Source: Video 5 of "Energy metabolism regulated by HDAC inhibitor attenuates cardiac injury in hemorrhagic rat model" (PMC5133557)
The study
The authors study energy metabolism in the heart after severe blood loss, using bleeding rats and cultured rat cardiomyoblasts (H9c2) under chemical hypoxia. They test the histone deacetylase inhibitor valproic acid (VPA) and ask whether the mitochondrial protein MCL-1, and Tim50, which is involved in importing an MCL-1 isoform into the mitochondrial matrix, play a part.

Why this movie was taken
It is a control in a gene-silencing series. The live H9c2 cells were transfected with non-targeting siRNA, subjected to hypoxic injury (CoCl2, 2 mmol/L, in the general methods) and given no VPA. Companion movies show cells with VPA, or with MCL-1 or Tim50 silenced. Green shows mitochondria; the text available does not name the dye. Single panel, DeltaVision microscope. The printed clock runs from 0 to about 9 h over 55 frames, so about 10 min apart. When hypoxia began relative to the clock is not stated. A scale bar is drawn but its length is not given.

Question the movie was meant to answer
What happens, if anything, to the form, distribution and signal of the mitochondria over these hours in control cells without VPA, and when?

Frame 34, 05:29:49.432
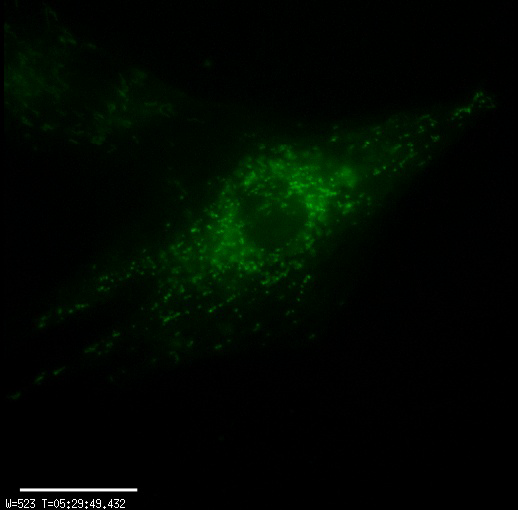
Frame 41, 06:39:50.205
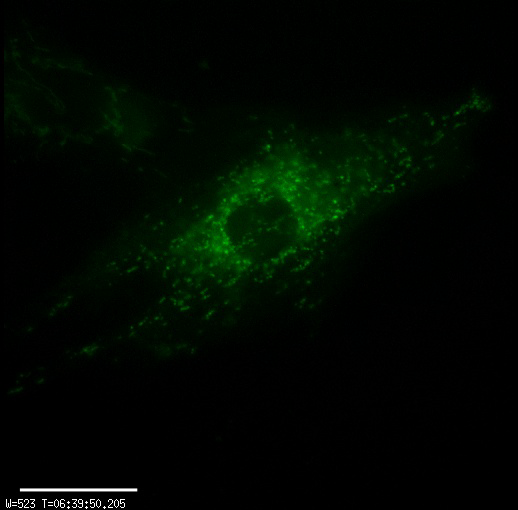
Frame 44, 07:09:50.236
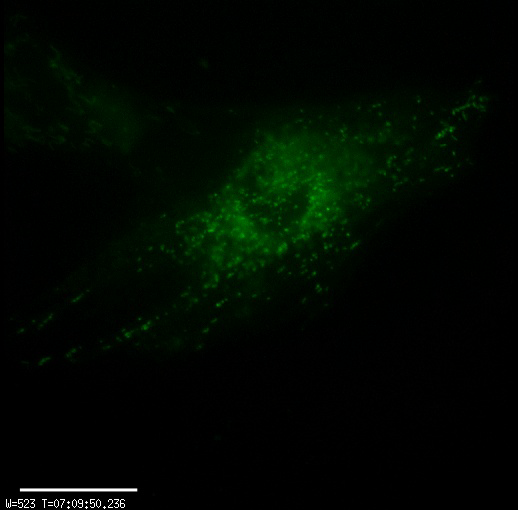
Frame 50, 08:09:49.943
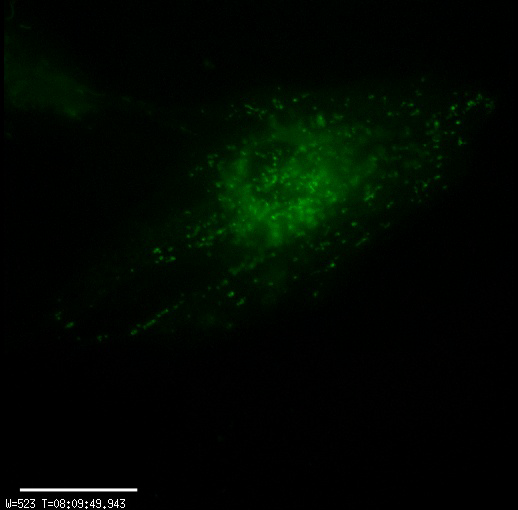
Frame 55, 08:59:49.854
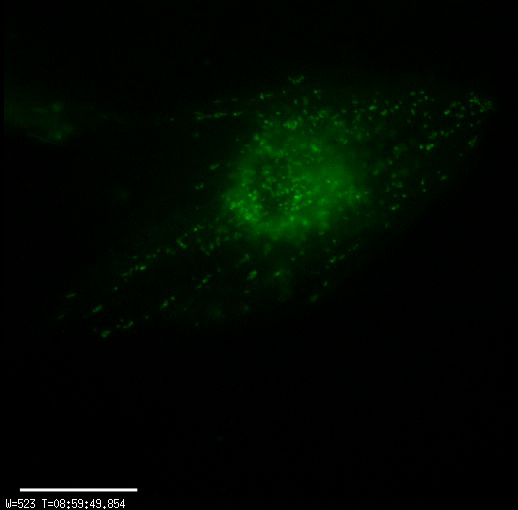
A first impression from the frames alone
Sharp mitochondria crossing the nucleus while the ring around it is blurred: organelles probably spread under a lifted nucleus. Seen: from about 7 h the dots overlying the nucleus are crisp, clearest in frames 45, 50 and 51. The perinuclear collar is hazy, and organelles in the thin processes are crisp too. The dots crossing the nucleus therefore share a focal plane with the flat periphery, which lies near the substrate. Inference: they sit beneath the nucleus, in a space opened as the nucleus and the collar rise. This would account for the late haze without dye leakage, and for the apparent loss of clear nuclear area without shrinkage. A nucleus lifting off its basal contact could reflect loss of the actin cap, contraction of the cell centre, early detachment or preparation for division. The notes left above versus below open. Alternative: the focal plane moved and the dots lie in another layer or a nuclear groove.

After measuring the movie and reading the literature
Sharp mitochondria across a nucleus, hazy ring around
Late in one film the mitochondria seen across a cell's nucleus are in focus while the crowd around it is blurred, but some were already in focus over the nucleus at 3 hours and similar ones appear in three of five sister films, so the film cannot show that the nucleus lifted.

This is one rat cardiomyoblast, filmed in fresh medium after six hours in cobalt chloride and MitoTracker Green staining. Height was never recorded, so whether its nucleus lifted cannot be tested here. The two weak focus controls also fail to show stage drift: a speck outside the cell and debris in movie S7 do not sharpen as mitochondria narrow.

What is seen is real in part. The nuclear area is softer than the surrounding ring in 7 of 7 sampled frames up to 37, and sharper in 13 of 15 from frame 40 on. At 51, 15 of 22 fitted spots over the nucleus are narrow, against 7 of 25 in the ring. The thin periphery is sharp too. A position near the substrate is a fair inference, but untested.

The stated onset is wrong. At 3 h, 9 of 16 nuclear spots are already narrow, and at 6.5 h 9 of 11. Between, in frames 25-37, few are, and at frame 54 only 5 of 16. Mitochondria therefore lay on one face of the nucleus before 7 h, though I have not shown a constant layer. What does change near 7 h is brightness: the nuclear outline goes from half the ring's level to equal it between frames 43 and 45, while total signal is flat. The outline is hard to place after that.

Narrow dots over the nucleus recur in 3 of 5 sister movies (S6 with VPA, S7 and S10) and increase with time in each; S1 lacks them and S9 was not measured. The full late picture recurs in 0 of 5. Thin-region spots narrow through this movie and in 2 of 5 sisters, not in the other three.

I favour an existing nuclear-face population coming into focus as plane and cell shift relative to each other (about 50%), over thickening of the cell centre (28%), the proposed lift with a new gap (12%) and a dorsal or grooved position (10%). Against my choice stand the specks, the gap at frames 25-37 and the absence of a late opposite trend between nucleus and ring (Spearman -0.05).

Figure 5d appears to show this cell late in the film as the untreated control. Since focus differs across it, its haze alone should not be read as damage; that is my inference. The nearest opened paper describes mitochondria above and below nuclei under confinement. What would be new, a lift after cobalt chloride with organelles spreading beneath, is not shown.

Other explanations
1. Cell centre thickens or rounds and the collar leaves the plane, without a new gap under the nucleus (about 28%). For: brightness step in 43-45, compact hazy body afterwards, no clear drift in the speck. Against: processes stay spread to the end. Untested: height.
2. First reader: nucleus lifts and organelles enter a new basal space (about 12%). For: same focus as the periphery, more nuclear spots late (density 28-65 per 10,000 px in frames 13-40, 62-92 in 42-55), few narrow ones in 25-37. Against: narrow dots at 3 h, and in 3 of 5 sister movies, including S7 and S10 with a dark, clear nucleus. Untested: any height change.
3. Dots above the nucleus or in a groove (about 10%). For: in 45 and 48 they form a band between two dark patches. Against: shared focus with thin periphery. Not excluded.
4. Dye leak or bleaching as cause of the late haze: little support; mean signal is flat over frames 43-55 and sharp organelles persist. Leak within the cell is not separately tested.

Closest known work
Nearest: PMC12396426 (opened, passages), a review: under confinement mitochondria accumulate above and below the nucleus and sit in grooves. Same: mitochondria on nuclear faces. Differs: compression, not H9c2 after CoCl2. Left as new: only the possible timing and a lift, neither shown here.
PMC5974301 (opened, passages): loss of the perinuclear actin cap raises nuclear height. Same: possible mechanism. Differs: fibroblasts; no such mitochondrial layer in the passages seen.
PMC8835529 (opened, passages): fragmentation, then one-sided perinuclear clustering with death. Differs: plasma-activated medium, cancer cells, beside the nucleus.
PMC5406405 (not opened): CHCHD4 and perinuclear mitochondria.
PMC11368818 (not opened): widefield images hold projected 3D information blurred by the point spread function; bacteria.
No report of mitochondria spreading under a lifting nucleus after CoCl2 was found in checks (titles and abstracts only).

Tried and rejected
My first draft counted S1 as a repeat from its sharpness ratio; spot fits and crops show blurred, faint nuclear signal, so it is withdrawn. Speck as focus control: no sharpening, large, touched by a process about frames 52-53. S7 debris: stable to 25, then abrupt loss of brightness, unusable later. Late anticorrelation of nuclear and collar sharpness: none. Automatic dark nuclear area: unstable. S9 spot widths: 13-19 spots per time, no trend, uninformative.

